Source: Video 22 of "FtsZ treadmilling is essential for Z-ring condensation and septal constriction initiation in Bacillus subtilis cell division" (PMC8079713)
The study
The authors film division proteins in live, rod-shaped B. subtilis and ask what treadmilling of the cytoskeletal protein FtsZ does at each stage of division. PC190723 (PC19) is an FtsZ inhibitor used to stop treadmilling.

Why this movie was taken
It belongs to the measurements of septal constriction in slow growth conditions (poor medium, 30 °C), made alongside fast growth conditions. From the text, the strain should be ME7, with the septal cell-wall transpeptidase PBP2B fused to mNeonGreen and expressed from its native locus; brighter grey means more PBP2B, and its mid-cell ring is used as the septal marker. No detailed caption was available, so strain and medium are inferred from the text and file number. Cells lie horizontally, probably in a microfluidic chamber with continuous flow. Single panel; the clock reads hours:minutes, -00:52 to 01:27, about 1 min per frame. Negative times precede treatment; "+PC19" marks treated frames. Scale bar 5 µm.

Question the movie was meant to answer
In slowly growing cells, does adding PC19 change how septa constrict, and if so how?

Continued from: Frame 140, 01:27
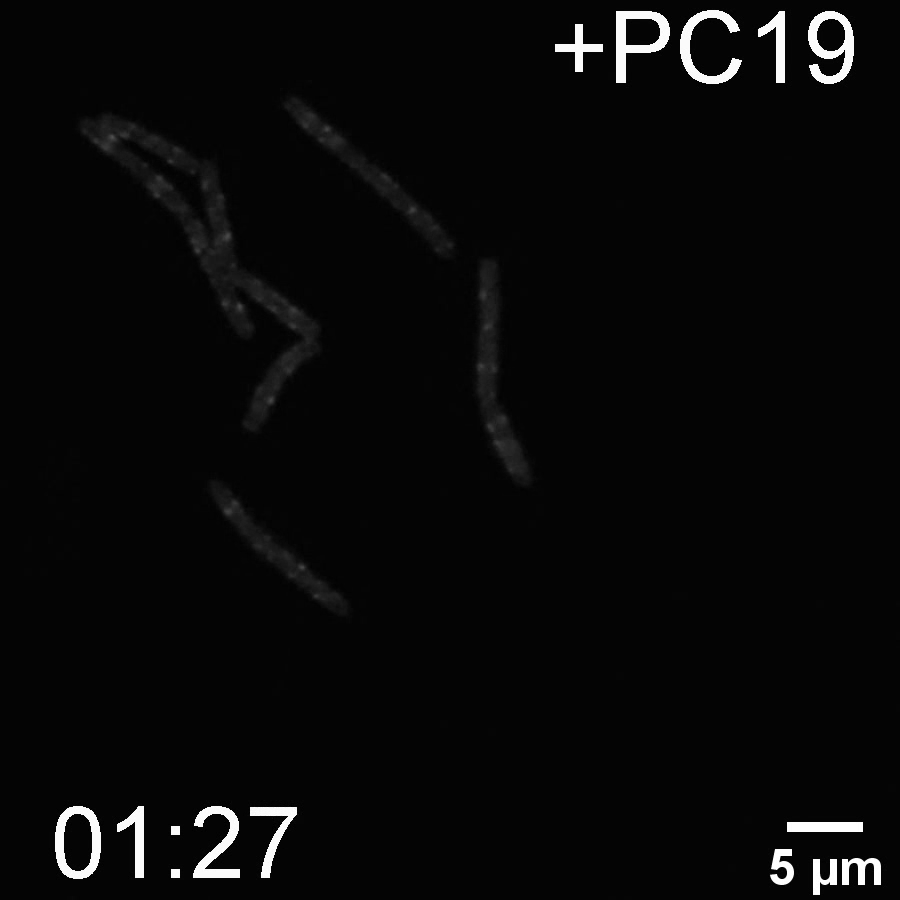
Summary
*B. subtilis* divides by building a cross-wall inward. In other work, treadmilling FtsZ gathers into a Z-ring that recruits PBP2B, which crosslinks new septal wall, and PC190723 arrests treadmilling within seconds (PMC10994842). Here only PBP2B, presumably, is labelled.

Before PC19, paired spots narrowed to bars and dots. Septa then released PBP2B abruptly, for example by -00:34, -00:26, -00:18 and -00:13, and daughters often formed new mid-cell rings within two to four minutes. By -00:06 young, constricting and nearly closed septa coexisted.

After PC19, nearly closed septa lost their dots, and a bent joint at 00:27 suggested one had sealed. Four rings that were still wide when the drug arrived narrowed: two in the two-ring chain, one in the right-edge chain and one at the lower edge of the field. PBP2B then left finished septa slowly. Cells kept elongating and some parted. New sites recruited only weak, loosely grouped PBP2B, including a faint full-width band from 01:13 to 01:27, and none tightened into a bright ring.

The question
Partly. PC19 does not stop septa that are already established, but it prevents tight new PBP2B rings.

The main narrowing, from about 0.8 to 0.4 µm, took 15-24 min in five rings that did this without drug. With drug present for all or most of it, it took about 14 and 17 min in two rings, 27 min in the lower-edge ring and 37 min in the two-ring chain's inner ring, which paused at about 0.65 µm between 00:24 and 00:40. These ranges overlap, so this movie cannot show a change in rate. Published measurements report a 14-33% slower constriction rate when treadmilling is arrested, depending on growth conditions (PMC10994842), a difference too small to resolve with so few rings and no mock-treated control.

The end of division changes more clearly. Four untreated septa kept a dot under 0.4 µm for 6-9 min before release; three that became dots under PC19, in both sites of the two-ring chain and at the lower edge, kept it for 16-20 min.

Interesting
1. Untreated daughters gained PBP2B rings within minutes of a septum's fading (-00:34 to -00:11). Cells may recycle enzyme to waiting Z-rings. I am fairly sure of the sequence, less of the source. Photoconverting PBP2B at one septum, with FtsZ labelled in a second channel, would separate recycling from new synthesis.

2. PBP2B loss from finished septa slowed after PC19. The main fall took 1-2 min at six untreated septa but about 4-13 min at seven that released under the drug, and the authors' fast-growth PC19 movie shows the same shift. Treadmilling may help clear the machinery, or the last gap may seal slowly. I am fairly sure of the slowing, unsure of the cause. A membrane dye to mark sealing, with FtsZ in a second channel, would separate these.

3. PC19-treated chains bent sharply at PBP2B-depleted joints and some parted (00:30, 01:13). Autolysins probably still split finished septa without treadmilling, helped by flow. I am fairly sure the joints are septa, less sure of the mechanism. Mutants in the separation hydrolases LytF, CwlS and LytE (PMC10653849) and controlled flow would test it.

